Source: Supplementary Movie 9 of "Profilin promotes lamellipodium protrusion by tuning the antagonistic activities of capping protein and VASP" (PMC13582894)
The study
The authors use CRISPR/Cas9 knockouts in B16-F1 mouse melanoma cells to ask how the actin monomer-binding protein profilin relates to the Arp2/3 complex, Ena/VASP proteins, capping protein and formins in building actin protrusions.

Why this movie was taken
It tests re-expressed profilin 1 constructs in profilin 1 knockout cells (clone Pfn1-KO #20). All cells express EGFP-mDia2-ΔDAD, a constitutively active form of the formin mDia2; the grey signal is taken to be this EGFP channel. Four panels, left to right: no profilin construct; Halo-tagged mouse profilin 1 wildtype; Y6D mutant (deficient in polyproline binding); R88E mutant (deficient in actin binding). The cyan cross on the cells in the last three panels is not explained; it probably marks cells positive for the Halo construct. Cells sit on laminin-coated glass, imaged live by fluorescence with a 100x objective every 5 s, from 0 to 150 s by the printed clock. Each panel has its own scale bar; its length is not given.

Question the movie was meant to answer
Where is the mDia2 signal, and what do the cell edges look like and do over time, in each of the four conditions?

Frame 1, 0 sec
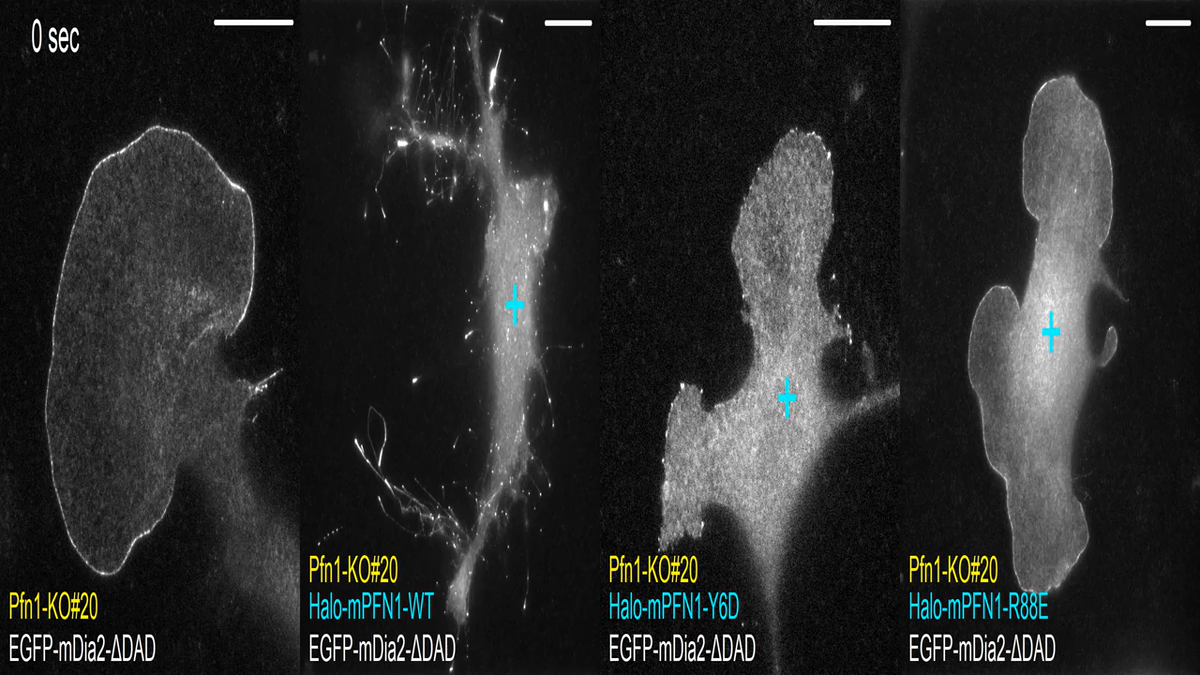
MDia2 is a formin: its FH2 domains ride on the growing barbed ends of actin filaments, while its polyproline FH1 region captures profilin-bound actin and feeds it to that end. Deleting the DAD removes autoinhibition, so this EGFP-mDia2 is always active, and in other work on B16-F1 cells an active mDia2 localised to lamellipodial edges and filopodial tips and promoted filopodia (PMC2229861). The rescue constructs split profilin's job: Y6D should bind actin but not polyproline, R88E polyproline but not actin. The test is which contact determines where active mDia2 works and what protrusion it builds.

Without profilin 1, the cell has a broad, smooth-edged, lamellipodium-like front, with mDia2 in a thin, nearly continuous line along its margin. The wildtype-rescued cell is instead narrow and bristles with long, thin, filopodium-like processes, many capped by bright mDia2 spots, as expected of formins at clustered barbed ends. The Y6D cell has flat lobes with mDia2 in separate puncta and a few short projections along a rougher edge. The R88E cell resembles the knockout, its rounded lobes outlined by a fine mDia2 rim. Neither mutant cell shows the wildtype bristle, so both contacts seem to be needed. The Y6D puncta need not mean partial rescue, because a knockout cell without any construct in another movie of this study also has a beaded mDia2 edge. This is one cell per condition, and expression levels may differ.

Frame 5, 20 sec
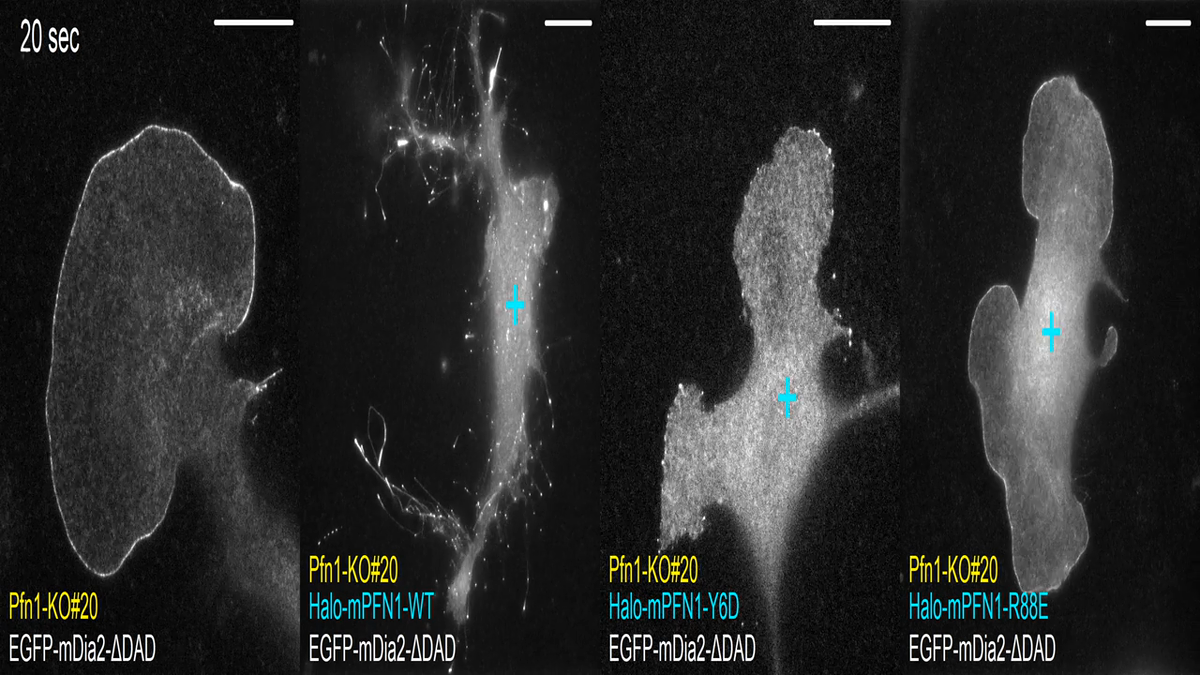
Active mDia2 keeps its characteristic place in each cell for these 20 s, so each pattern is a sustained arrangement rather than a momentary flash. The knockout keeps its thin, nearly continuous mDia2 line while its broad front holds almost the same outline. The R88E cell also keeps its fine rim, except at one shoulder of its upper lobe tip, which dents slightly and brightens as if the membrane begins to fold. The Y6D cell retains separate mDia2 puncta, and its upper lobe tip starts to creep outward.

The wildtype-rescued cell is the restless one. Most of its processes and tip spots stay, but a long thin process standing out from its flank loses its outermost spot, then swings away and blurs between 10 and 20 s. A blurred, still tip-labelled shaft suggests a bundle that is not stuck to the glass and tilts out of focus, rather than one that disassembles.

A formin-lined edge that barely moves need not be idle: filament growth could be balanced by rearward actin flow, or elongation could simply be slow without profilin-delivered actin. This movie has no actin label to separate these possibilities.

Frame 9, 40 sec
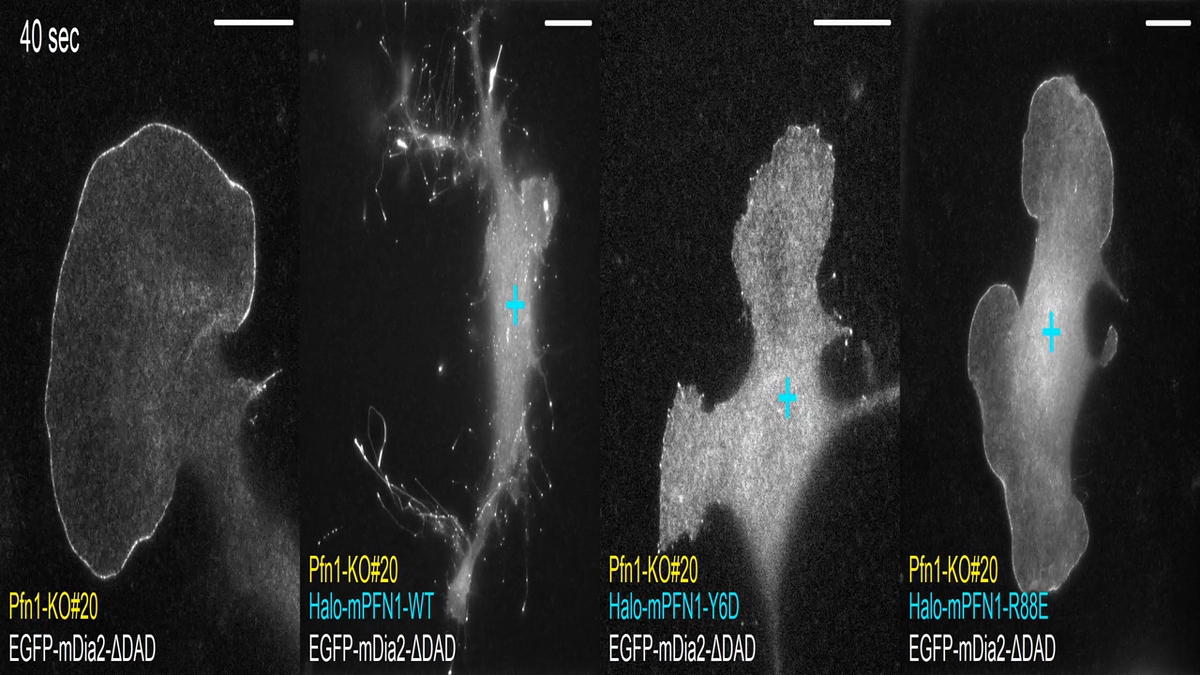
Where the edges move, active mDia2 stays on them as they creep forward, so the formin is probably riding slowly growing barbed ends rather than marking a stalled membrane. The Y6D cell shows this best: its upper lobe tip extends slightly and changes from a rounded cap to a blunter, notched edge, with mDia2 puncta still at the membrane. Uneven advance between discrete formin clusters could produce those notches, though local retraction could too.

The knockout front gains a sliver at both ends while keeping its nearly continuous mDia2 line, as if growth were spread along the margin. The R88E lobes creep outward by a similarly small amount, while the folded shoulder at the upper lobe tip becomes a brighter dent, probably a small ruffle.

In the wildtype-rescued cell, the long flank process disappears from focus, and a cleft separates the flat flank lobe more clearly from the cell body. On another flank process, a bright mDia2 spot partway along the shaft begins to move steadily outward from about 25 s. A formin travelling toward the tip is what an elongating filament inside the bundle would produce, although sliding of the whole shaft could look the same.

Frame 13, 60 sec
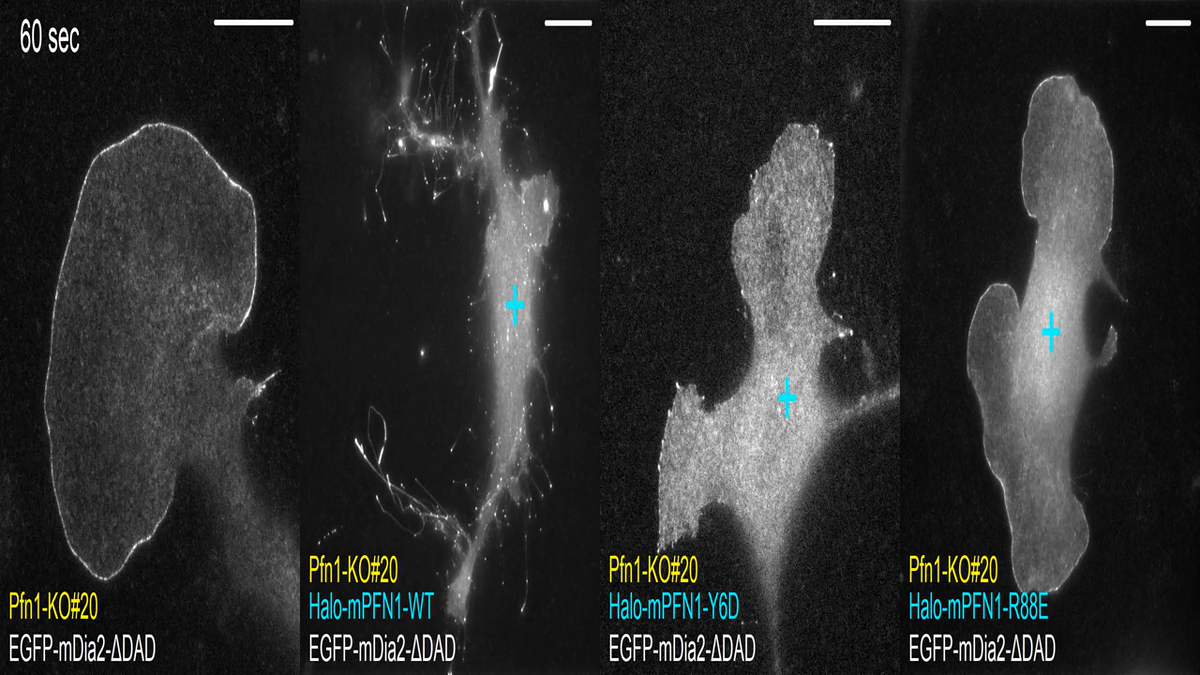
Active mDia2 keeps the same broad arrangement in all four cells for another 20 s, but the R88E rim begins to break up. Along the lower flank of its upper lobe, the continuous mDia2 line thins and opens into gaps, while the opposite margin of the same lobe stays lined. So this is a local change of the edge, not general fading. The small process beside the R88E cell body also narrows and becomes more pointed, as it has since the start, probably by slow retraction.

In the knockout, the nearly continuous mDia2 line and smooth front hold, with an advance of only a sliver. The Y6D lobe keeps its blunt, notched tip and separate mDia2 puncta; parts of the tip still creep outward, more slowly than before. On its flank projection, a separate bright spot folds in and joins the projection, so formin clusters here can merge as well as grow outward.

The wildtype-rescued cell keeps its flat flank lobe at about the same size, so wildtype profilin does not exclude sheet-like edges, perhaps branched by Arp2/3. On the neighbouring flank process, the mid-shaft mDia2 spot continues outward, consistent with filament elongation inside the bundle.

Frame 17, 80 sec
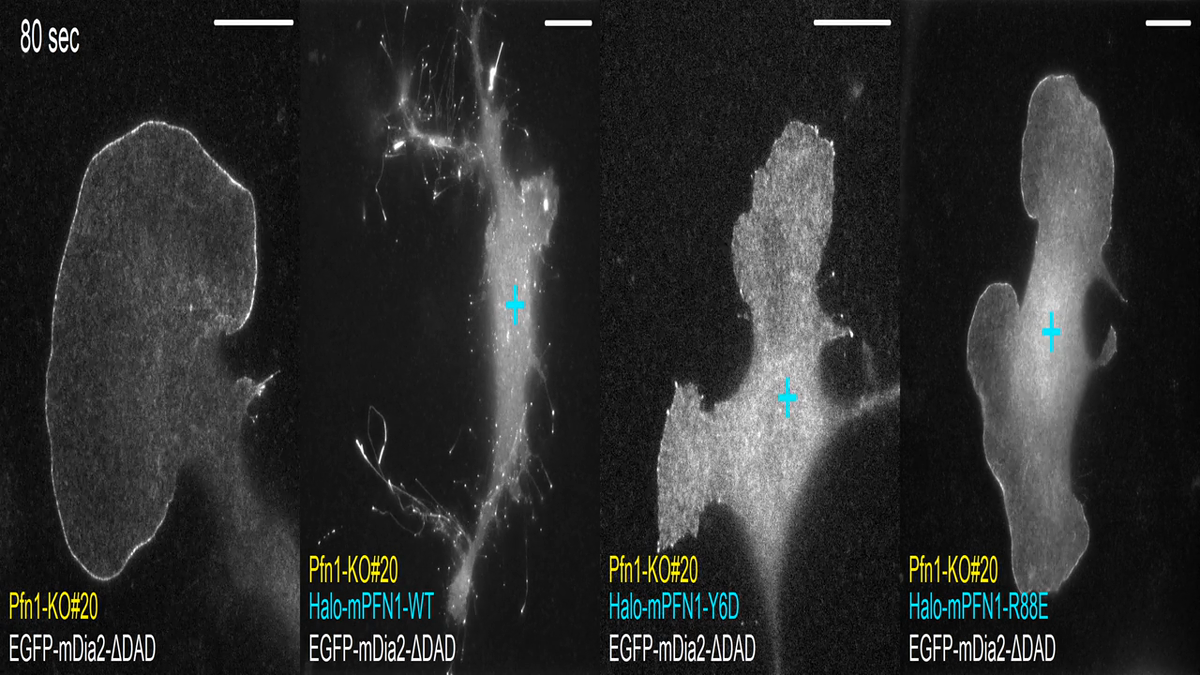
The R88E cell loses more of its mDia2 rim along the lower flank of its upper lobe, where the line breaks into separate spots and the margin starts to draw back. The rest of the lobe stays lined and creeps outward, so the formin line goes with advancing membrane and breaks up where the edge gives way. Whether the loss of formin causes the retreat or follows it cannot be told from this signal alone.

In the Y6D cell, the upper lobe tip and the outer margin of the side lobe gain at most a sliver, with separate mDia2 puncta remaining on the ragged membrane. The knockout also creeps outward at its upper margin with its mDia2 line intact. Since the knockout advances as well, Y6D growth need not depend on Y6D profilin; Arp2/3-built networks or other profilins could support both. The infolded edge beside the knockout's rear flattens or loses contrast, probably a small ruffle settling.

In the wildtype-rescued cell, the flat flank lobe changes only at its corners. The mDia2 spot on the flank process keeps advancing along its shaft, several times faster than the lobed cells' edges, as expected if profilin-fed filaments elongate quickly.

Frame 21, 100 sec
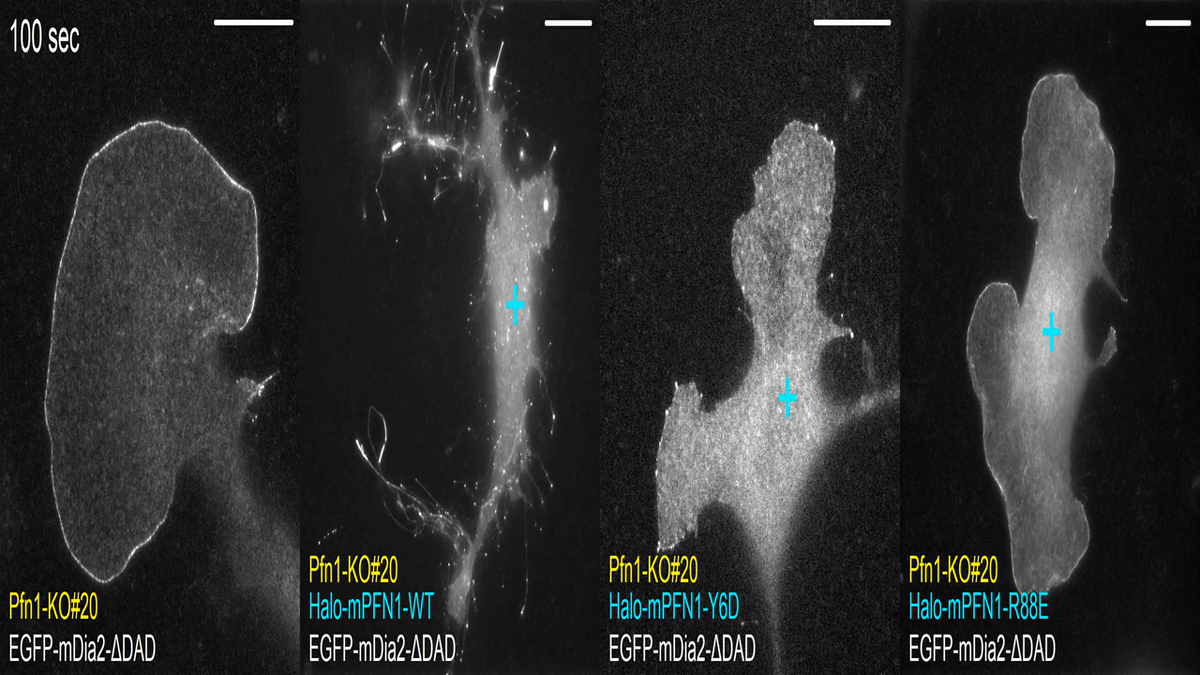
A tip-labelled process comes into view beside the flat flank lobe of the wildtype-rescued cell, more likely by swinging into focus than by growing. It is a faint blur at 85 s, a sharp spot at 90 s and a spot on a shaft by 95 s, without first extending from the edge. A second mDia2 spot nearby goes through the same change from haze to bright spot. These look like formin-capped bundles waving above the glass. The flank process with the travelling mDia2 spot behaves differently: it stays sharp while the spot moves steadily toward the tip, so outward growth is the better reading there.

The R88E upper lobe now has separate mDia2 dots instead of a line along most of its lower flank, and this margin retreats a little further. A bright knot also forms higher on the same side, probably membrane folding back. The small process beside the cell body thins further.

The knockout keeps its continuous mDia2 rim and gains slivers at both ends of its front. The Y6D lobes keep their scattered puncta, with only small changes along the notched edge, and its flank projections do not lengthen.

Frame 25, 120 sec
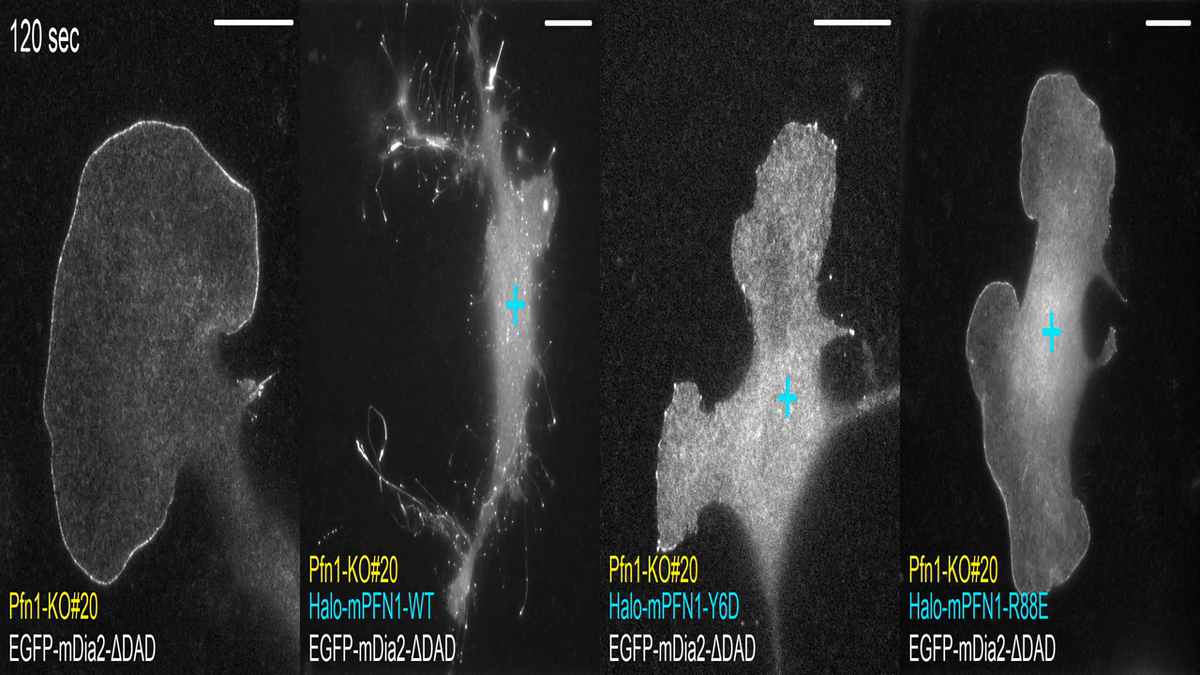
Active mDia2 keeps the main contrast between the cells two minutes in, but the R88E edge has clearly divided into two states. Its outer margin stays lined and creeps outward, whereas the lower flank of the upper lobe carries only scattered mDia2 dots and continues to retreat, making the side scalloped. A continuous formin line can therefore turn into puncta within about a minute in the same cell. Punctate mDia2 alone is then not a sign that a profilin mutant has partly restored filopodia.

In the Y6D cell, a fine mDia2-marked process on the concave side of the neck moves in against the edge, either folding back or being overtaken by the membrane. On the opposite flank, the tip spot on a faint stalk and the bright-tipped projection below it nearly hold their lengths.

The wildtype-rescued cell keeps the tip-labelled process beside its flat lobe. On the flank process, the old tip segment bends aside and folds back, and the advancing mDia2 spot becomes the leading tip, so this bundle is being remodelled while formin still moves outward. The knockout gains at most a sliver along its evenly lined front.

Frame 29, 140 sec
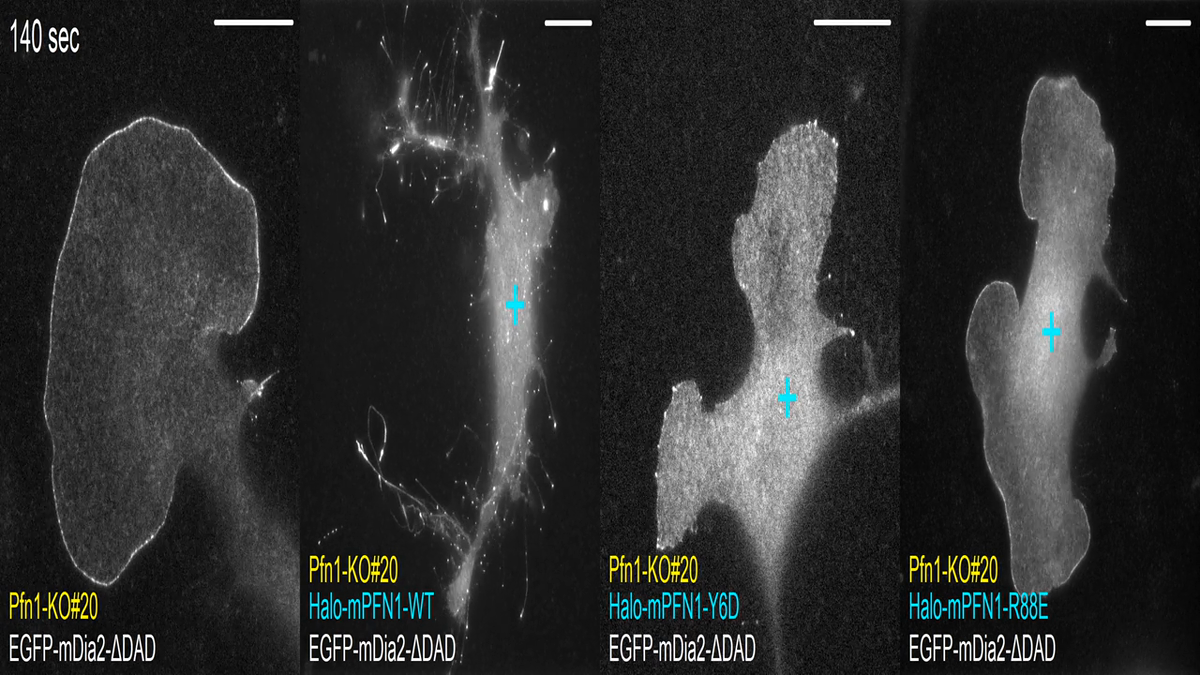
The tip of the R88E upper lobe, which had been creeping forward, now gives way. Between about 125 and 140 s the fine mDia2 line across the middle of the tip breaks up, a bright band gathers just behind it, and the margin flattens and draws back. Membrane curling upward into a ruffle would do this, carrying formin inward with it, though retraction with pooling of mDia2 would look similar. The lobe's lower flank stays scalloped and dotted, while its outer side remains lined.

The Y6D upper lobe also changes at its tip: one shoulder blurs and recedes, while two short mDia2-bright spikes beside it extend slightly. The smoother outline therefore reflects loss on one side as well as growth on the other. The free spot beside its flank projection and the tip spot on the faint stalk both remain, without new filopodia.

The knockout continues to creep outward under its continuous mDia2 line. In the wildtype-rescued cell, the mDia2 spot now at the end of the flank process continues outward, and the process beside the flat lobe stands without clear lengthening.

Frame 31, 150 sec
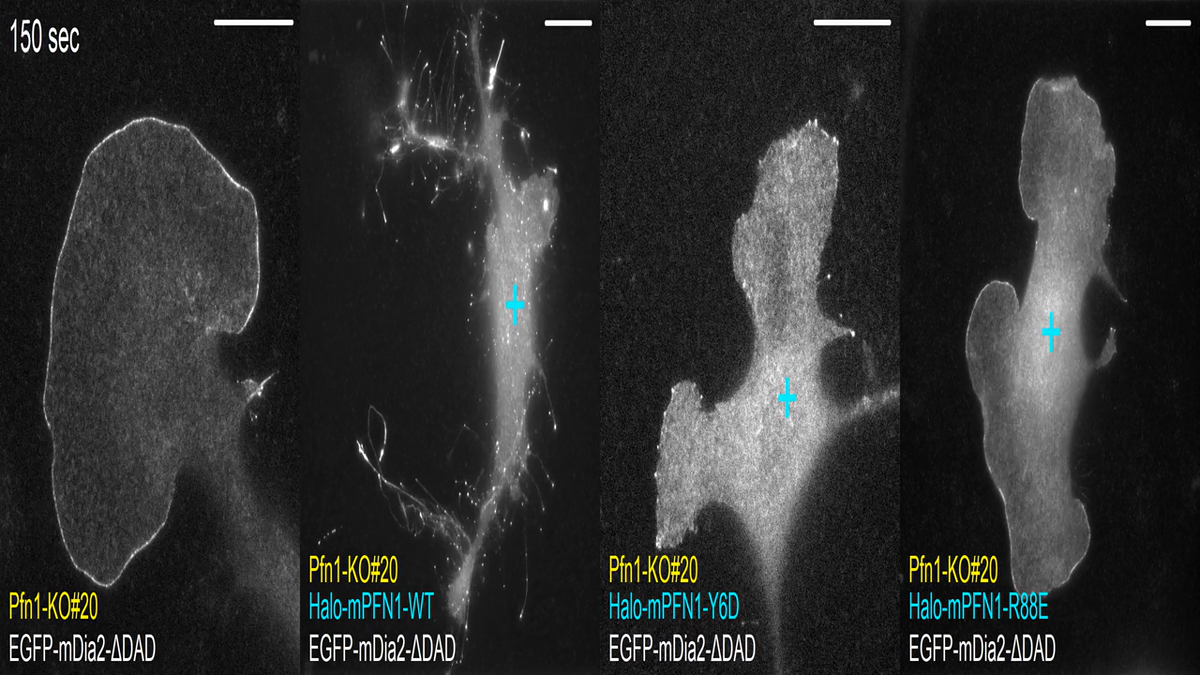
In the wildtype-rescued cell, the process beside the flat lobe suddenly folds or collapses. It stands out until 145 s, and 5 s later its bright tip lies almost against the lobe's corner. The formin signal persists, so the tip complex did not obviously fall apart. The abruptness suggests that the bundle bent over or tilted, or was pulled back, rather than shrinking by slow disassembly. A second tip spot nearby sharpens again at the same time, as a waving bundle would when it returns to focus.

The Y6D upper lobe roughens again at its tip, with a bright mDia2 streak and a brighter patch just inside the receding shoulder, perhaps a backfold or ruffle; its flank spots persist. The R88E tip stays drawn back with its bright inner band, and its scalloped flank keeps only scattered dots, while the opposite margin is still finely lined. The knockout keeps its continuous line.

Over 150 s the knockout front has advanced by roughly 4-8% of its scale bar at the sides, and the outer lobe margins of the R88E and Y6D cells by a similar fraction of theirs. Wildtype profilin alone goes with the dense crop of filopodia, so these single cells fit both profilin contacts being needed and do not rank them.

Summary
Formins such as mDia2 ride growing barbed ends of actin filaments and accept actin from profilin through their FH1 region; with purified proteins, profilin raised the fitted actin on-rate of mDia2-bound ends from 1.5 to 18.4 per µM per second (PMC5969902). Here constitutively active mDia2 kept its main arrangement for 150 s in three cells. The knockout kept a thin, nearly continuous line on a smooth front, the wildtype-rescued cell kept long, filopodium-like processes with bright tips, and Y6D kept puncta on ragged lobes. R88E began with a fine rim on rounded lobes, but part of it broke up.

The lobed edges crept outward slowly and at similar rates, sideways by about 4-8% of the scale bar in 150 s in the knockout, Y6D and R88E cells, if the bars are equal. In the R88E upper lobe, the lower flank lost its mDia2 line from about 60 s, became dotted and scalloped, and retreated; its tip advanced until about 120 s, then drew back with a bright inner band. The Y6D upper lobe advanced, then one shoulder receded after 120 s. In the wildtype cell, bundles swung in and out of focus, one folded down at 150 s, and an mDia2 spot on another travelled outward from about 25 s, several times faster than the lobed edges.

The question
The movie answers where mDia2 sits clearly for these cells, but explains the mechanism only partly. mDia2 lines smooth, lamellipodium-like edges in the knockout and in the advancing parts of the R88E cell, caps filopodium-like processes with wildtype profilin, and forms edge puncta with a few projections with Y6D. Only wildtype profilin gives the dense crop of filopodia, which fits both actin and polyproline binding being needed. The cells do not rank the two contacts: an R88E edge became punctate too, and a knockout cell in another movie of the study has a beaded mDia2 edge without any construct. One cell per condition, unknown expression, differing magnification and no actin label prevent a firm conclusion.

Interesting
1. The knockout carries a small tuft of mDia2-bright spikes on its concave rear margin, while its front stays smooth. Formins may still bundle filaments locally without profilin 1, perhaps using profilin 2, or these may be retraction fibres. The tuft's presence is fairly certain, its nature is not. Actin and fascin labelling, plus profilin 2 depletion, would test this.

2. In the R88E upper lobe, one flank changes from a continuous mDia2 line to separate dots between about 60 and 120 s as it retreats, while the opposite margin stays lined and advances. Formin arrangement may therefore follow local edge state as much as the profilin mutant. I am confident of the change, not of which came first. Actin imaging with kymographs and Arp2/3 inhibition would help.

3. In the wildtype-rescued cell, an mDia2 spot moves along a flank process by about a quarter to a third of the scale bar between about 25 and 150 s, and becomes the leading tip when the old tip segment folds back near 110-120 s. This could be an elongating filament inside the bundle, or sliding of the shaft. The movement is clear, its cause unknown. Photobleaching of tip mDia2 and bundle actin could distinguish these.

